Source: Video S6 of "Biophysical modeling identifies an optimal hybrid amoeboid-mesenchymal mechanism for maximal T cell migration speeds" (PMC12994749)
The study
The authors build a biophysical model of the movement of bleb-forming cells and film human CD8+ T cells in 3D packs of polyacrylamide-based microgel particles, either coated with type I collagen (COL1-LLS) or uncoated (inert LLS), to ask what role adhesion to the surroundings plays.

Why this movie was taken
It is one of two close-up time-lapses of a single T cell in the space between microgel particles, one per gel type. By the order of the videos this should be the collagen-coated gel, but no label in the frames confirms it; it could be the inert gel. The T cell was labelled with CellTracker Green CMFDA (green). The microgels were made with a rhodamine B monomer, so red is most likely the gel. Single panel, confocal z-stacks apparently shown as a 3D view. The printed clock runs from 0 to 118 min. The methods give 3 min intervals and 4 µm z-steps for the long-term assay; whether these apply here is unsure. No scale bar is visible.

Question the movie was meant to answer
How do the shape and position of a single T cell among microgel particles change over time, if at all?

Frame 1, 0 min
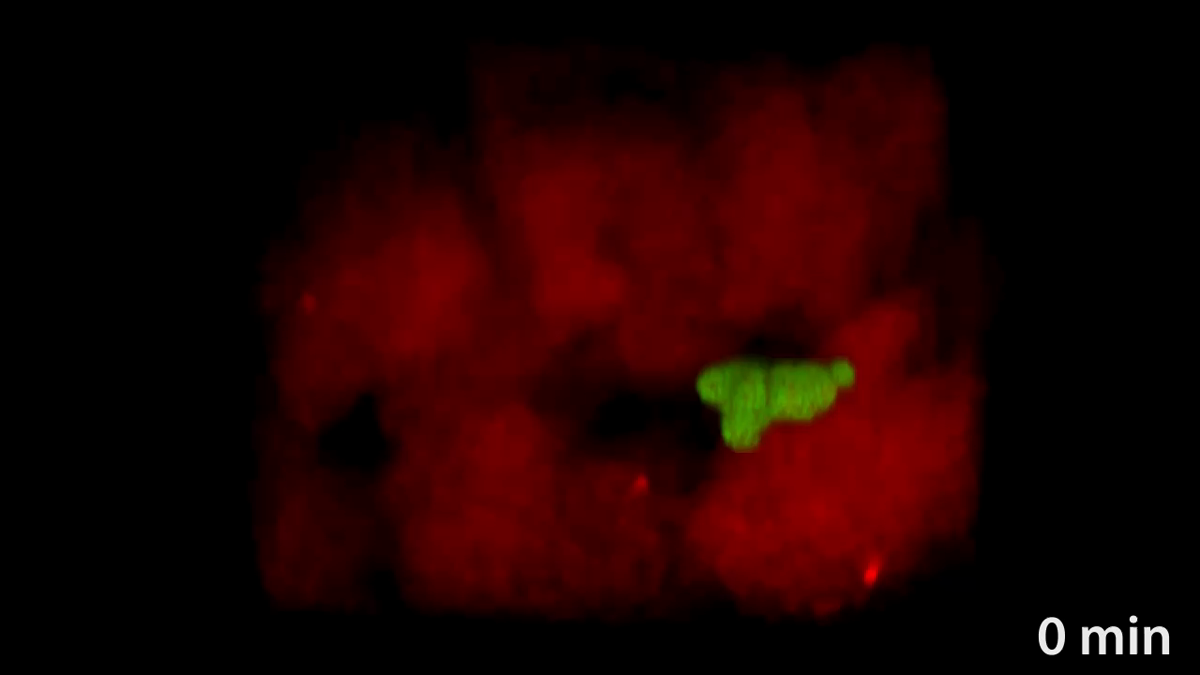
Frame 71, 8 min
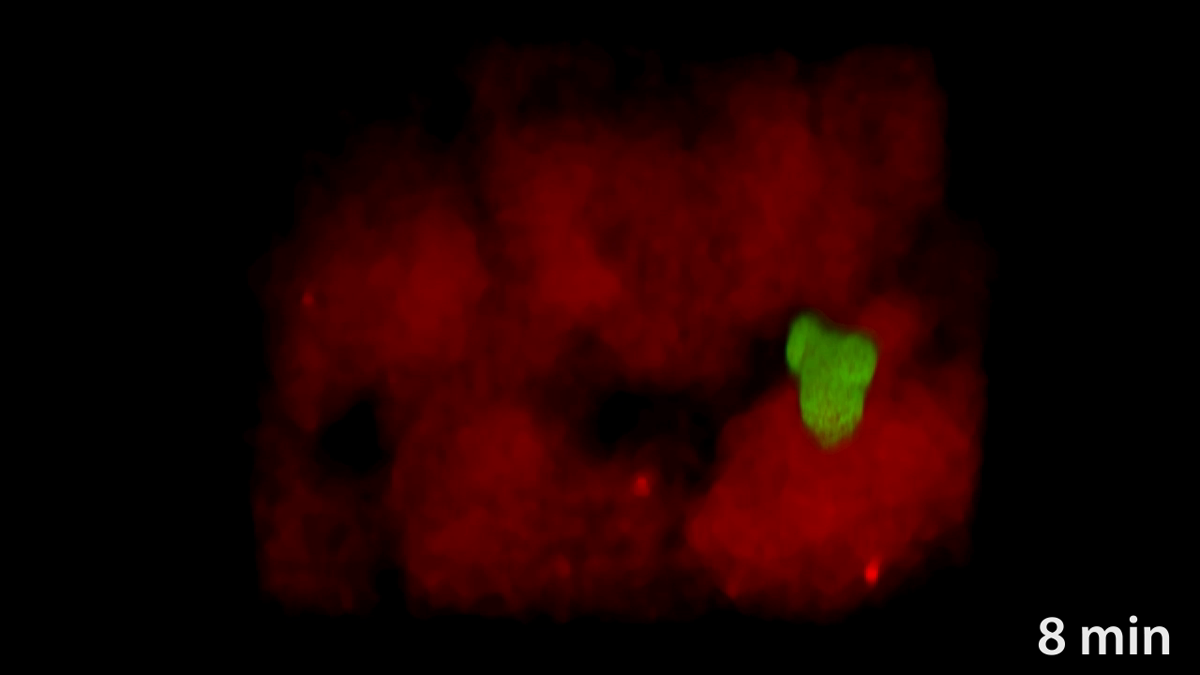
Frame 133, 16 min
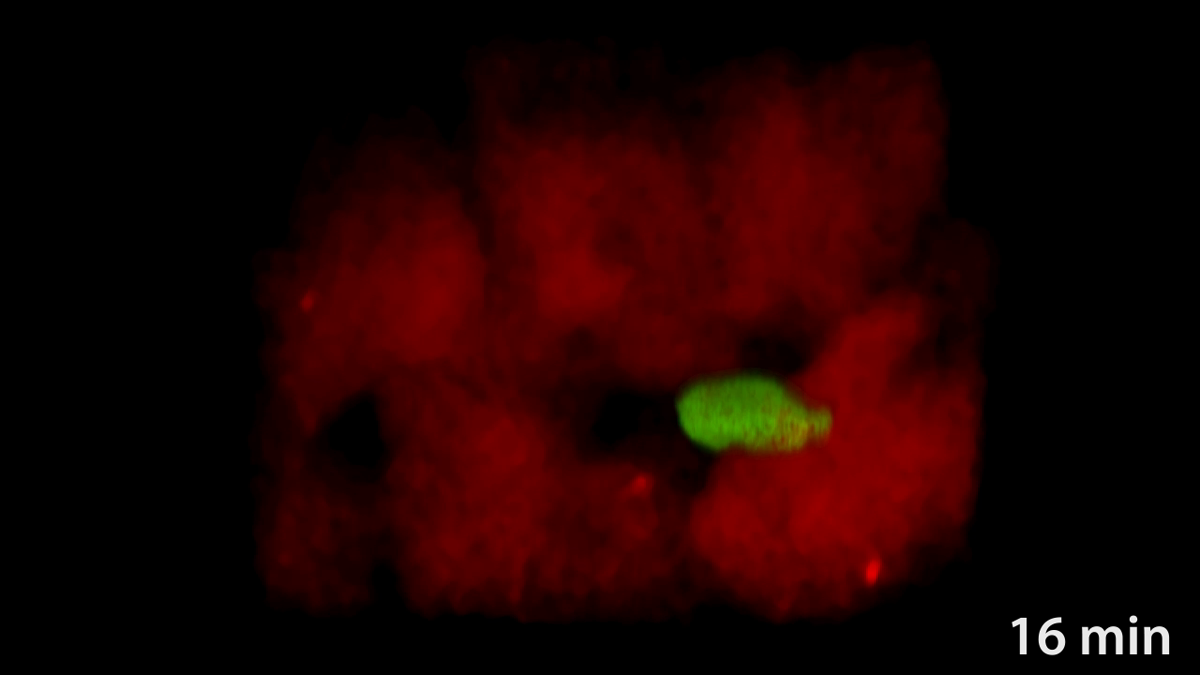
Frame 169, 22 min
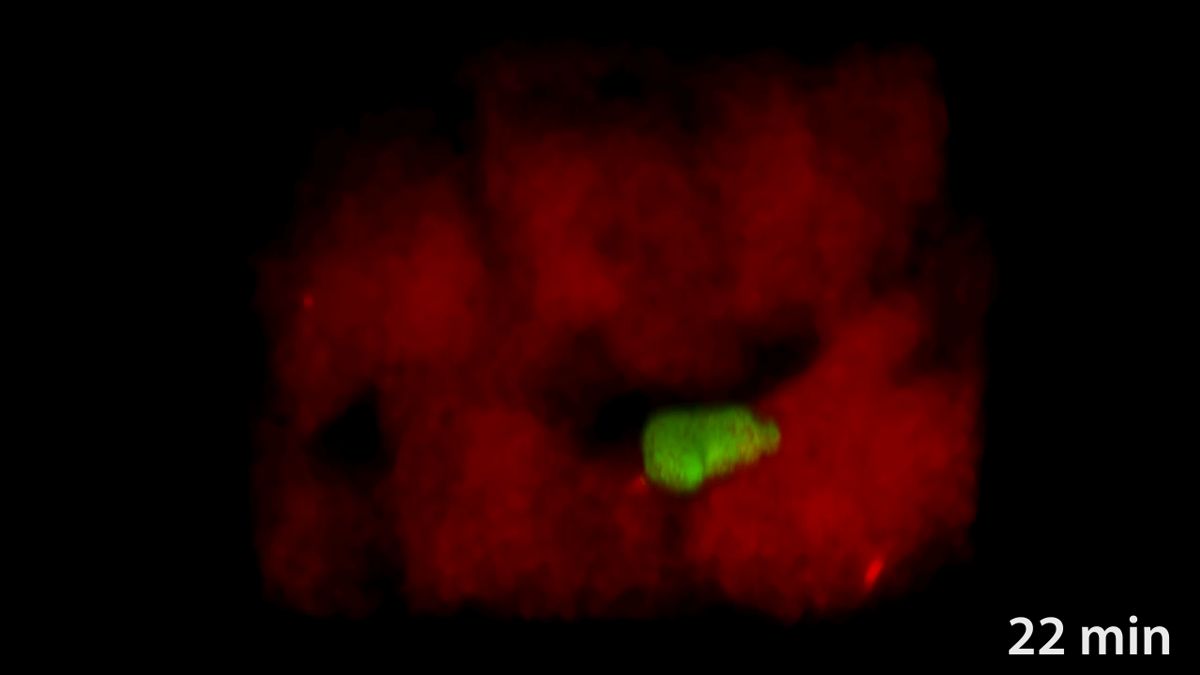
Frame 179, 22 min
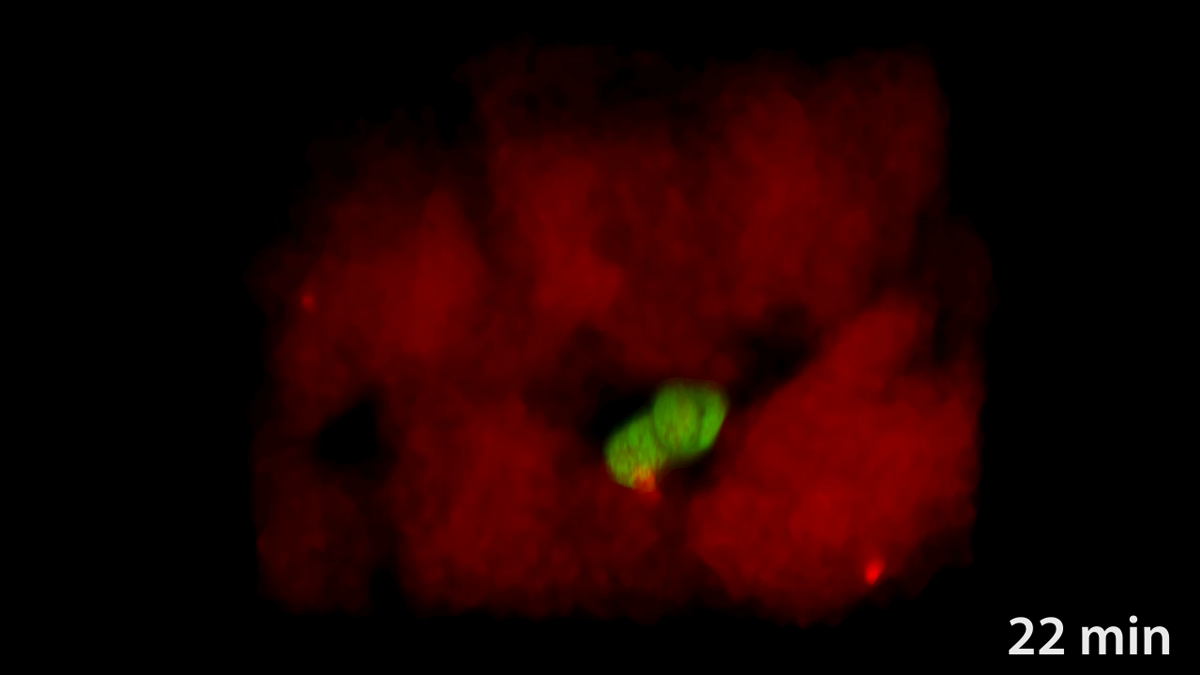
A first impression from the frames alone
The cell's range shrinks once it touches the speck, as if leashed. Frames: before contact (0-20 min) the cell lies well away from the speck and at 2-10 min sits far along the large particle. After contact at 22 min, the speck lies against or close to the cell in nearly every sampled view to 118 min. The cell's far end never again gets as far along the particle as it did at 6 min, although the front pushes that way many times. Inference: the speck may be a local anchor that turns strong shape change into back-and-forth motion. That would be an adhesion effect set by one object rather than by the general coating. The cell could also simply prefer this pore or have slowed with time, and this is one event in one cell.

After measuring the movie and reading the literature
A T cell catches and moves a speck
In a gel meant to offer nothing to grip, one filmed T cell reached a small red speck that had been still, and for the next hour and a half the speck shifted about with the cell and stayed on or near it, but whether the speck held the cell back was not tested and is doubtful.

What this movie cannot test comes first: there is no depth information, no release of the cell, and no comparison cell. It is one cell, one speck and one contact, so why the cell stopped going far is unproven.

What is seen is firm. For 20 minutes the red speck does not move by more than 2 pixels, and the cell stays at least 45 pixels away. The cell arrives at 22-24 minutes. At all 49 later time points it is within 21 pixels of the speck. Measured only where the speck lies clear of the cell, the speck is off its home site at 42 of 43 later time points, and its steps follow the cell's steps in both directions, more strongly than any time-shifted pairing. The gel and a second speck stay still. In selected views the narrow tail end rests on the speck. I infer a mechanical coupling; pulling is more likely than pushing, because the speck moves toward the departing cell.

The leash is another matter. The cell never regains its earlier farthest point, at 0 of 49 later time points, but its reach was already falling before contact. Soon after contact its range was somewhat smaller; in windows starting at 30-40 minutes it was larger than before contact, and it became clearly tight only from about 70 minutes. Step size did not change, nor did mean squared displacement at 2 or 16 minutes; only lags of 4-10 minutes fell. Speck position did not predict recoil, in a weak test. The tail tip tracked the speck well only from 76 minutes. A favoured pore or ordinary fluctuation explains the lost reach better.

The condition needs correcting. Figure 6E shows this cell and speck under 'inert LLS', so there is no collagen coat to contrast with. The paper says cells there lack the ability to adhere; its text, searched by keyword, returned no mention of the speck, and the supplement passages returned concern simulations.

The nearest known result is that T cells swimming over a non-adhesive surface drag beads to their rear. What is left as new is an untreated object, in an inert 3D gel, coupled to one cell for 96 minutes. The speck may be gel or cell debris, and if it is debris nothing follows about gel adhesion. The deciding work is to score all inert-gel cells in the original stacks for attached fragments, compare their travel, and sever or block the link.

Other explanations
1. Pore preference or geometry explains the lost reach, about 0.45. For: inert-gel tracks are short (Figure 6C); a fixed grid point on the rim was also usually outside yet never over 25 px from the cell after 50 min, so nearness alone is weak evidence. Against: does not explain the speck's motion.
2. Spontaneous fluctuation or slowing, about 0.3. For: the fall began before contact; in the low-power movie later range halved after 49/230 wide windows (inert) and 101/267 (collagen), coarse tracking that cannot see fragments. Against: step size did not fall.
3. Passive pushing without adhesion, about 0.15. For: adhesion is never seen directly. Against: the speck follows the departing cell.
4. Rendering artefact, about 0.03. Against: outside-only detection gives the same co-motion; home site empties; reference speck still.
5. The speck is cell debris, not gel, about 0.4. Not testable here; it would remove any inference about gel adhesion.

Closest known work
Nearest: PMC8058417 (opened by passages). Activated human T cells swimming over an antifouling surface catch beads and drag them back to the uropod; ICAM-1 beads let go within 5 min, in contrast to VCAM-1 beads. Same: a T cell without substrate adhesion carries an object at its rear. Left as new: an untreated native object in an inert 3D microgel, coupled for 96 min, in one cell.
PMC13248798 (opened): fibroblasts move adhesive GelMA microgels. Different cell and adhesive gel.
PMC10008099 (opened): inert versus COL1 LLS with glioblastoma; lack of adhesion in inert LLS; nothing on carried fragments in passages read.
PMC12994749 (source, opened): pictures the speck, does not discuss it.
PMC6946705 (abstract only): hydrogel microparticles report immune-cell forces.

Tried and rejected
Artefact: rejected by drift, reference speck, home-site and outside-only checks. 'Range falls at contact': rejected in that form. Elastic leash: next-step regression negative but weak. Persistent pinning of the tail tip: holds from 76 min only; rejected for the whole of 50-118 min. Nearness as evidence: weakened by the fixed-point control. Brighter, larger speck after contact (24-60 px in the earliest steps, up to 309 px later): real on screen but may be unmasking; some steps before contact gave 0, so not claimed. Low-power tracking: coarse, used only as weak support for fluctuation.

